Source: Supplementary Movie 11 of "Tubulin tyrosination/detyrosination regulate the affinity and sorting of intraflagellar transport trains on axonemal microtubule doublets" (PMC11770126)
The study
The authors work on cilia of the green alga Chlamydomonas reinhardtii. Intraflagellar transport (IFT) trains carry material from base to tip (anterograde, kinesin-2) and from tip to base (retrograde, dynein) along the microtubule doublets of the axoneme. The authors ask whether removal of the last tyrosine of alpha-tubulin (detyrosination) matters for this traffic.

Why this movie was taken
The cell is a VashL mutant (CRISPR knockout, strongly reduced detyrosinated tubulin) carrying IFT46-mNeonGreen, which labels the IFT-B part of trains (white on black). A micropipette delivers a tiny shot of detergent (1% Igepal CA-630) that dissolves the ciliary membrane and leaves the bare 'parent axoneme'. Single-panel TIRF movie, 40 ms per frame, with ATP in the buffer. The printed clock runs from -1.240 s to +3.520 s; zero is presumably the demembranation, but this is not stated. A green arrow marks an anterograde train, a magenta arrow a retrograde train. Scale bar 2 µm. Which end is the ciliary tip is not labelled. A companion movie shows cells without the VashL mutation.

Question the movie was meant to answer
What do anterograde and retrograde trains do on a mutant axoneme once the membrane is removed?

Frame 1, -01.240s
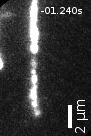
The system is a single Chlamydomonas cilium, in which nine microtubule doublets inside a membrane sleeve serve as a two-way track. Kinesin-2 hauls IFT trains toward the tip and dynein brings them back toward the base. Earlier work in this alga placed anterograde trains on the B-tubule of each doublet and retrograde trains on the A-tubule, which keeps opposing traffic from colliding; detyrosinated tubulin is enriched on B-tubules. This cell lacks VashL, the enzyme that removes alpha-tubulin's terminal tyrosine, so that chemical difference should be largely lost.

Detergent will dissolve the membrane, which normally holds trains close to the doublets. What then keeps a train on its track is its own grip through motors and tubulin contacts, and ATP in the buffer lets motors keep working.

At 1.24 s before zero the membrane is presumably still intact. IFT46 is confined to one narrow line about 10 µm long, close to a full-length cilium. Trains crowd one half so densely that they merge (the signal is saturated there), while the other half carries separate clusters beyond a sparse stretch and a weaker one at the visible end. One still frame cannot show direction, or whether that end is the tip.

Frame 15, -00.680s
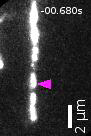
Anterograde traffic is still running, and the membrane presumably still encloses the axoneme, since IFT46 stays on the line and none spreads into the buffer. The front of the crowded group advances into the sparse stretch by about 1 µm in the first 0.44 s, roughly 2 µm/s, as expected if kinesin-2 is pulling these trains (2.1 ± 0.4 µm/s in intact cilia of this alga, PMC5662288). The authors mark a retrograde train in the outer half, and their arrow shifts slightly the opposite way. Together these clues make the visible free end probably the tip, with the base out of view beyond the crowded half.

By −0.680 s a gap separates the marked train from IFT46 nearer the tip. Overlapping trains hide its path, so its retrograde direction rests mainly on the authors' label. The tip region flickers rather than filling once: it brightens at −1.120 s, dims at −1.040 s and is bright again from −1.000 s. Trains cannot cover that stretch within one or two frames, so the flexible tip probably swings toward and away from the glass, in and out of the TIRF field.

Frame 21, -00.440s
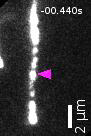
Both motors are still working inside what is presumably an intact membrane. The marked train separates from the IFT46 it had merged with and heads away from the probable tip, about 0.9 µm in 0.24 s by the authors' arrow. That is roughly 3.6 µm/s, close to the dynein-driven retrograde speed known in this alga (3.0 ± 0.7 µm/s, PMC5662288). Its direction now has support from the train itself, so it no longer rests mainly on the label.

The front of the base-side group comes the other way by about 0.6 µm (roughly 2.4 µm/s), consistent with kinesin-2, and resolves into separate trains. The two are almost touching at −0.440 s but have not passed, so they do not yet test whether opposing traffic stays on separate tracks in this mutant.

Near the tip, a small cluster detaches from the main mass by −0.480 s and shifts baseward, possibly another retrograde train departing. A fainter fragment left behind by the marked train hardly moves and dims; its direction is unresolved.

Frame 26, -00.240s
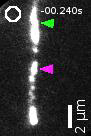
Traffic in both directions continues as the detergent shot begins, and two opposing trains now meet. The marked dynein-driven train keeps heading baseward at about 2 µm/s, slower than just before, and overlaps the train coming from the base. The rear of that train still advances tipward at roughly 1.7 µm/s, so neither is visibly blocked, as expected on separate tracks. They have not yet separated, so passage is unproven; the bright spot on their tip side barely moves and could be material shed by the marked train.

Nearer the tip, the small cluster travels baseward about 0.55 µm (2.8 µm/s), supporting a second retrograde train. Faint IFT46 first on its base side later lies on its tip side; the two probably passed each other. A spot ahead of the crowded group stays put, perhaps a paused train.

The authors now mark an anterograde train inside that group. The ring that appears at −0.240 s is the authors' sign for the detergent shot, but IFT46 remains confined to the cilium, so the membrane has not visibly failed.

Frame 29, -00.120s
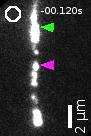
The opposing trains now resolve, most simply because they passed each other. IFT46 that had merged at the marked train separates into a compact spot on the base side, which the authors follow as the retrograde train, and a tip-side group, presumably including the anterograde train. The authors' arrow gives about 0.34 µm baseward in 0.12 s (2.8 µm/s), so dynein is probably still pulling unhindered. Identities blurred during the overlap, but passage suggests that opposing traffic can share this axoneme despite the mutation, at least while the membrane presumably remains.

The second retrograde train reaches and merges with the tip-side group. Fainter IFT46 beyond it shifts tipward and condenses, consistent with anterograde travel, though the tip also swings sideways. The spot I called paused creeps tipward at about 1.5 µm/s, so it is probably a slow anterograde train.

Within the crowded base-side group, the marked anterograde train advances by the authors' arrow, while the group's front does not. No IFT46 escapes.

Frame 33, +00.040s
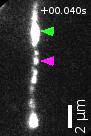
Both motors still work as the detergent shot ends, and the cilium loses no IFT46 in the single 40 ms step after it. The authors' ring for the shot is last present at 0.000 s, so zero marks the end of detergent delivery, not proof that the membrane has dissolved. In the authors' membrane-dye movie the sheath disappears only some tenths of a second after its shot, so trains here may still be enclosed; nothing yet shows them released or losing hold of the doublets.

Within the crowded group, the marked anterograde train advances tipward about 0.37 µm (2.3 µm/s) by its arrow, and the group's front follows. The marked retrograde train averages about 2.2 µm/s baseward by its arrow, mostly in the first 40 ms. It leaves a second spot on its tip side, probably a separate overlapping train, but slowing cannot be distinguished from uncertain tracking during that overlap.

The small spot just baseward barely moves, so my "slow anterograde" reading was too firm; a paused train is again plausible. Faint IFT46 nearer the tip drifts tipward, while the tip itself swings sideways.

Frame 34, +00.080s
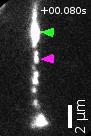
The cilium's tip end abruptly changes shape, the first change since zero that could reflect detergent acting on the membrane. The IFT46 pool there widens from roughly 0.8 to 1.4 µm, far broader than an axoneme, and its centre shifts about 0.6 µm sideways. Failing membrane could let pooled IFT46 spread, or detergent flow could push the flexible tip. Because the signal still reaches the pool's old edge, a swing blurred within one 40 ms exposure explains it at least as well. The neighbouring stretch shifts sideways too, which favours bending.

Elsewhere the trains stay on the doublets and none visibly disperses. By the arrows, the anterograde train advances about 0.08 µm and the retrograde one about 0.17 µm, so kinesin-2 and dynein are probably both still pulling; a single step is too short for reliable speeds. The retrograde train now merges with the small spot on its base side. Nearer the tip, faint IFT46 sharpens into spots, perhaps because that stretch moved closer to the glass.

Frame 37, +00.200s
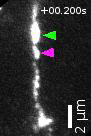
Both motors are still pulling after zero, while the tip end gives the first plausible sign of membrane failure. By the authors' arrows, the anterograde train advances 0.28 µm (2.3 µm/s), though saturation hides it. The retrograde train moves 0.5 µm baseward (4.4 µm/s), but its trailing edge gives only about 3 µm/s, more plausible for dynein. Fainter IFT46 extends from the crowded group to meet it, probably another anterograde train; whether they pass is unresolved.

At the tip, faint specks appear beside and beyond the pool by +0.200 s, possibly IFT46 escaping through dissolving membrane. In the last 40 ms, trains between the tip and the marked retrograde train dim abruptly but stay aligned with the axoneme. IFT46 loss or bending out of the TIRF field could explain this.

The pool leaves its old edge, supporting a swing, but stays about 1.2 µm wide, so I overstated motion blur earlier; a bent tip or spreading material is likelier.

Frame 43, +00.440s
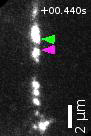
Motors are still working along the axoneme, but traffic slows where the two marked trains approach each other. By the authors' arrows, the anterograde train advances about 0.3 µm and the retrograde one covers a similar distance baseward, roughly 1.2–1.3 µm/s each. The crowded group's front hardly moves while its rear closes up, and the visible spot at the retrograde train stays nearly put. Overlap with an oncoming train, local crowding or altered grip on the axoneme could explain this.

General motor failure cannot. Nearer the tip, three trains advance tipward about 0.6–0.7 µm (2.6–3 µm/s), and a small retrograde train crosses the sparse stretch at 4–5 µm/s before slowing against the marked spot.

Those tip-side trains have rebrightened, so their earlier dimming was probably bending out of the TIRF field rather than IFT46 loss.

IFT46 between trains fades to nearly background, and the tip pool shrinks and fragments. Both fit dissolving membrane, though trains leaving the gap and further bending also contribute or could mimic it. Most trains remain aligned on the doublets.

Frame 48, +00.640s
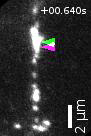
Opposing traffic in the marked region stays slow and becomes tightly packed, while kinesin-2 keeps working nearer the tip. By the authors' arrows, the anterograde train gains about 0.3 µm and the retrograde one about 0.2 µm in 0.2 s, 1–1.5 µm/s each, and their signals fuse by +0.600 s. IFT46 then bulges up to 0.5 µm sideways there, possibly a train pushed partly off its doublet, or doublets parting. A collision fits, but saturated overlap could still hide trains passing.

Nearer the tip, the anterograde trains advance 0.4–0.6 µm (2–3 µm/s), and a faint spot leaves them baseward, probably a retrograde train. ATP and motor activity therefore persist, making a local obstacle likelier.

At +0.520 s a compact IFT46 spot appears about 2 µm beside the tip and stays fixed, probably escaped material stuck to the glass. This is the strongest sign yet that the membrane has opened, at least at the tip.

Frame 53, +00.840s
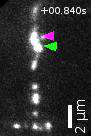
The authors' arrows now cross: the retrograde train gains about 0.9 µm baseward (roughly 4.7 µm/s) and the anterograde train about 0.4 µm tipward (2.2 µm/s). This suggests passage, but the small sideways spot beside the fused mass, where the retrograde arrow ends, has barely moved, so that speed rests largely on the labels. Separately, a faint finger of IFT46 stretches from the base-side end of the mass, shifts about 0.4 µm baseward, and comes free by +0.72 s before fading. It is unmarked, but it is probably a retrograde train that got through the crowd.

The rear of the mass advances about 0.4 µm while its front stalls, so trains are still piling up. Its front is pushed sideways, perhaps because crowded trains are loosening from their doublets or the axoneme is bending.

Just tipward, a small retrograde train travels at about 4–5 µm/s and merges with a slower anterograde one. Farther out, two anterograde trains advance at about 1.4 and 2.3 µm/s, but a spot behind them stalls. Motors therefore still work, with hindrance now in more than one place. The tip pool breaks into separate spots, consistent with membrane loss there.

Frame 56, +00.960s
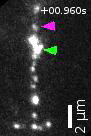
Dynein-driven trains now get past anterograde traffic, while kinesin-2 trains advance more slowly or stall. A faint spot separates on the base side of the piled-up mass, where the authors place the retrograde train. This strengthens the case for passage, though most IFT46 stays behind and saturation still hides its route. The arrow jumps 0.9 µm in 80 ms, then stops, so that is probably tracking uncertainty rather than dynein speed.

Just tipward, the merged pair separates: the retrograde train leaves baseward for the mass while its partner creeps on tipward, so these two have passed each other. The spot I called stalled held at least two overlapping trains; one leaves baseward at 6 µm/s or more, well above the 3.0 ± 0.7 µm/s of intact cilia (PMC5662288), and the other stays. Anterograde trains nearer the tip creep at 1–1.4 µm/s.

The mass's front advances about 0.2 µm, but the mass now spans over 1 µm sideways, much wider than an axoneme. Trains may be peeling off, or the doublets may be bending or splaying.

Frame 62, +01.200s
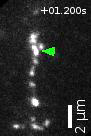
Dynein still drives fast transport past opposing IFT cargo, while anterograde trains slow and the base-side stretch loses its IFT46. The marked retrograde train, now clear of the pile-up, runs about 0.5 µm farther baseward at roughly 4 µm/s, then fades. As it does, the narrow IFT46 line around it broadens from about 0.6 to 1.3 µm by +1.04 s and is almost gone by +1.16 s. Release through dissolving membrane fits, with this stretch failing later than the outer half, but the base lifting out of focus would also blur and dim it. The train's fading is therefore not proof of detachment.

On the tip side, the retrograde train that left the stalled spot meets an anterograde train at about +1.04 s, merges, and emerges baseward by +1.12 s. It covers about 1.5 µm in 0.24 s (roughly 6 µm/s, fast for dynein), while its partner keeps advancing at 1.5 µm/s. This is the clearest passage so far, probably after membrane loss, so neither detyrosination nor membrane seems essential for every passage.

Other anterograde trains creep at about 1 µm/s, and the marked one nearly stalls (under 0.2 µm). The mass splits into two clusters and dims, with a spot about 0.5 µm beside it, too far for an intact axoneme; IFT46 may be detaching, or a doublet splaying.

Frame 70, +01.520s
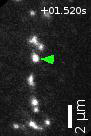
The marked anterograde train breaks free of the pile-up, so its near-stall was a local, reversible hindrance rather than kinesin-2 failure. It advances 0.67 µm in 0.32 s (2.1 µm/s) as a compact spot, leaving the base-side cluster almost in place. That cluster and the side spot now form an irregular, dimmer oblique line, more like IFT46 stuck to the glass or to a splayed doublet than moving trains.

The retrograde train that passed one opponent merges with the marked train by +1.240 s, but no clear spot emerges baseward, so this second passage is unproven.

Nearer the tip, behaviour is mixed. One anterograde train advances at about 1.5 µm/s and closes up behind a stationary one. The bright spot beyond splits: a train leaves tipward at about 2 µm/s while its partner stays. A smaller one reaches the hooked tip at about 1.3 µm/s.

New IFT46 spots brighten toward the base, some off the axis; these may be released material or doublets nearing the glass.

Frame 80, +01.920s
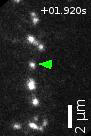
Kinesin-2 keeps several trains moving on the mutant axoneme about 2 s after zero, though at uneven speeds. The marked anterograde train advances roughly 0.5 µm in 0.4 s. It creeps at about 0.9 µm/s as it fades almost to background by +1.800 s, then speeds up as it reappears by +1.920 s. Because IFT46 returns just ahead on the same path, the train probably left the TIRF field rather than detaching, although another train appearing there could mimic this. A brief side lobe at +1.640 s does not settle whether the retrograde train passed.

Farther tipward, the closing pair fuses and creeps forward at about 1 µm/s, so the partner I called stationary is probably slow or intermittently held. The next bright train stays put while its former partner reaches the tip region at about 1.8 µm/s, dimming on the way.

The base-side oblique line hardly moves, supporting stuck material. Faint spots flicker beside the axoneme and near the tip, perhaps released IFT46 drifting; no clear retrograde run is visible.

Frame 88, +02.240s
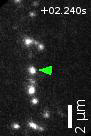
Kinesin-2 still walks along the mutant axoneme more than 2 s after zero, but neighbouring trains differ in whether they move. The marked anterograde train advances about 0.45 µm in 0.32 s (1.4 µm/s) and brightens on a continuous path, which supports my view that its earlier fading was departure from the TIRF field, not detachment. The fused pair ahead splits: its brighter part advances at about 1.5 µm/s, while a fainter part stays behind and dims, perhaps a held train or shed IFT46. The next train does not advance, so the gap to it shrinks from about 1.5 to 0.9 µm. With others still moving, a local hindrance or inactive motors on that train is likelier than ATP loss.

The oblique line's base-side end shifts about 0.3 µm while its other end stays, so I overstated that it is stuck; a flexing, splayed doublet also fits. Off-axis specks come and go, probably released IFT46 diffusing. No clear dynein-driven run is visible.

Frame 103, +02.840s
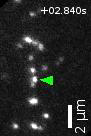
Kinesin-2 still drives individual trains nearly 3 s after zero, but transport is increasingly stop-and-go. The marked anterograde train advances about 0.8 µm in 0.4 s (2.1 µm/s), then nearly halts by +2.640 s. It leaves a stationary IFT46 spot where it began, so it was probably two overlapping trains, or part of it lost its motors or caught on the doublet. A retrograde train crossing it could look similar, and none is clearly resolved.

Ahead, a train advances at about 1.7 µm/s until it comes alongside the stalled one, which does not move; their side-by-side signals suggest different doublets. A spot near the tip brightens but stays put.

Toward the base, a new train leaves the oblique cluster at about 2 µm/s, so my view of that cluster as stuck or splayed was incomplete: a working track probably still runs through it. Off-axis spots, one about 1 µm from the axoneme, appear and persist, probably released IFT46 stuck to the glass.

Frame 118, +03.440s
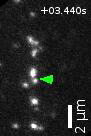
Kinesin-2 still works more than 3 s after zero, but moving and stalled trains now share this axoneme, and some trains appear to fall off. The marked anterograde train stays stalled for 0.6 s. A faint train just ahead of it leaves tipward at about 3 µm/s, reaching the next stalled train. One of the side-by-side pair there also runs ahead at 2.5–3 µm/s, while its partner stays. ATP is therefore not limiting; those stalls look specific to individual trains or doublets.

The runner halts near the tip by +3.240 s, blurs and vanishes from the track within 80 ms while neighbours stay bright, so detachment is likelier than bending out of the TIRF field. Beside the marked train, IFT46 emerges at about +3.32 s and shifts to about 0.8 µm off the axoneme, probably another detached train or one on a splayed doublet; the marked train itself hardly dims as it appears.

Baseward, the train from the oblique cluster advances at about 2.4 µm/s and merges with the stationary spot. The merged signal then creeps tipward at roughly 1.7 µm/s, closing on the marked train, so the obstacle there is not permanent. Another leg extends from the cluster. The off-axis spot about 1 µm from the tip region leaves its place by +2.880 s, so it was only loosely held. No clear dynein run is visible.

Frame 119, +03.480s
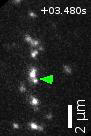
At least one train now looks free of the axoneme, while the marked train still holds its place on it. The IFT46 beside the marked train jumps about 0.4 µm farther away in this single 40 ms step, to about 1 µm off the axoneme, and becomes dimmer and blurrier. That is near 10 µm/s and sideways, so no IFT motor explains it. Diffusion or buffer flow carrying a detached train out of the TIRF field fits better than my alternative of a splayed doublet, though a whipping doublet remains possible.

A blurred IFT46 patch also appears nearly 3 µm from the axoneme, and a faint spot near the tip region shifts about 0.3 µm, both probably released material drifting. In contrast, the off-axis spot level with the tip region stays fixed, probably stuck to the glass.

The marked train keeps its position and brightness, and the bright train tipward of it remains stalled. The train behind the marked one edges about 0.1 µm closer, and the leg from the oblique cluster shifts tipward by a similar amount. Both fit continued stepping by kinesin-2 but are too small to show it in one frame.

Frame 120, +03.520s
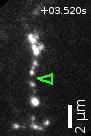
The authors now score the marked anterograde train as detached: their arrow becomes hollow, the sign they also use for a lost train in the companion movie. The cilium itself gives no new evidence, because the picture under this last time stamp is the one already seen at +1.160 s, shown again with a new clock and arrow. The brightened base-side clusters, the spots either side of the arrow and the vanished drifting IFT46 therefore belong to that earlier moment and are not events at +3.520 s.

The last true view, at +3.480 s, still shows the marked train on the axoneme, stalled, while another piece of IFT46 drifts away beside it. Detachment after a long stall is plausible on a bare axoneme, where only motors and tubulin contacts hold a train, but its moment is not visible here and rests on the authors' mark.

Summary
In this cilium, kinesin-2 pulls IFT trains tipward and dynein returns them along microtubule doublets normally enclosed by membrane. Before zero, dense IFT46 stays on one line, and opposing trains probably pass each other around −0.12 s. The detergent shot lasts from −0.24 s to zero. IFT46 between trains then fades in the outer half by +0.44 s, the tip pool fragments by +0.84 s, and the base-side stretch blurs and empties between +1.04 and +1.16 s. This fits membrane loss spreading from tip to base, although bending contributes and the exact moment is never visible.

Motors keep working. Anterograde trains walk at about 1–3 µm/s beyond +3 s, and retrograde trains at about 4–7 µm/s until about +1.2 s. Where the marked trains meet, they slow from +0.44 s, fuse by +0.60 s and spread sideways. The marked retrograde train emerges on the base side by +0.96 s, runs on and fades by +1.2 s. The anterograde train breaks free by +1.52 s, halts near +2.64 s and is still in place at +3.48 s. The picture at +3.52 s repeats the one from +1.16 s, so the authors' hollow arrow there is their score of detachment, not a visible event.

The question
Partly. After membrane removal, trains in both directions still move on the mutant axoneme, but irregularly. They pile up where the marked opposing trains meet, and anterograde trains later stall individually; at least one train is probably lost at about +3.28 s, and other IFT46 drifts off beside the axoneme. Passing remains possible: two retrograde trains merge with and emerge beyond anterograde trains, at about +0.76 to +0.92 s and +1.04 to +1.12 s, in a stretch that had probably lost its membrane.

In the companion cell without the mutation, the authors score the retrograde train as lost at +0.18 s. No retrograde path is visible there after about +0.2 s, while several anterograde trains walk on toward the tip. The mutant thus differs mainly in keeping retrograde trains moving for about 1 s, and its marked anterograde train is scored as detached. One cell of each kind, with membranes lost at different speeds, cannot show that missing detyrosination is the cause; that needs counts over many cells. A collision is likely but not proven, because saturation hides the tracks.

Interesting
First, stalled and moving trains share one axoneme. A bright train near the tip stays in place from about +1.4 to +3.48 s while neighbours advance. It may have inactive motors or be caught on one doublet. I am confident of the stall, not its cause. Two-colour imaging of kinesin-2 and IFT, or cryo-electron tomography of stalled trains, could test this.

Second, dynein trains hold the bare mutant axoneme longer than in the companion cell. Simulations suggest that dynein-2 binds the tyrosinated lattice more stably, and mutant doublets showed only tyrosinated alpha-tubulin (PMC12706001), so retrograde trains may grip better here. Their end after about +1.2 s may only mean that no new ones form at a disrupted tip. Confidence is low to moderate; run and detachment times in both strains would help.

Third, the meeting site leaves an oblique, widened IFT46 cluster that lasts to +3.48 s, though trains leave it tipward. It could be derailed trains or a splayed doublet. Confidence in the cause is low; labelling tubulin together with IFT46 would distinguish them.

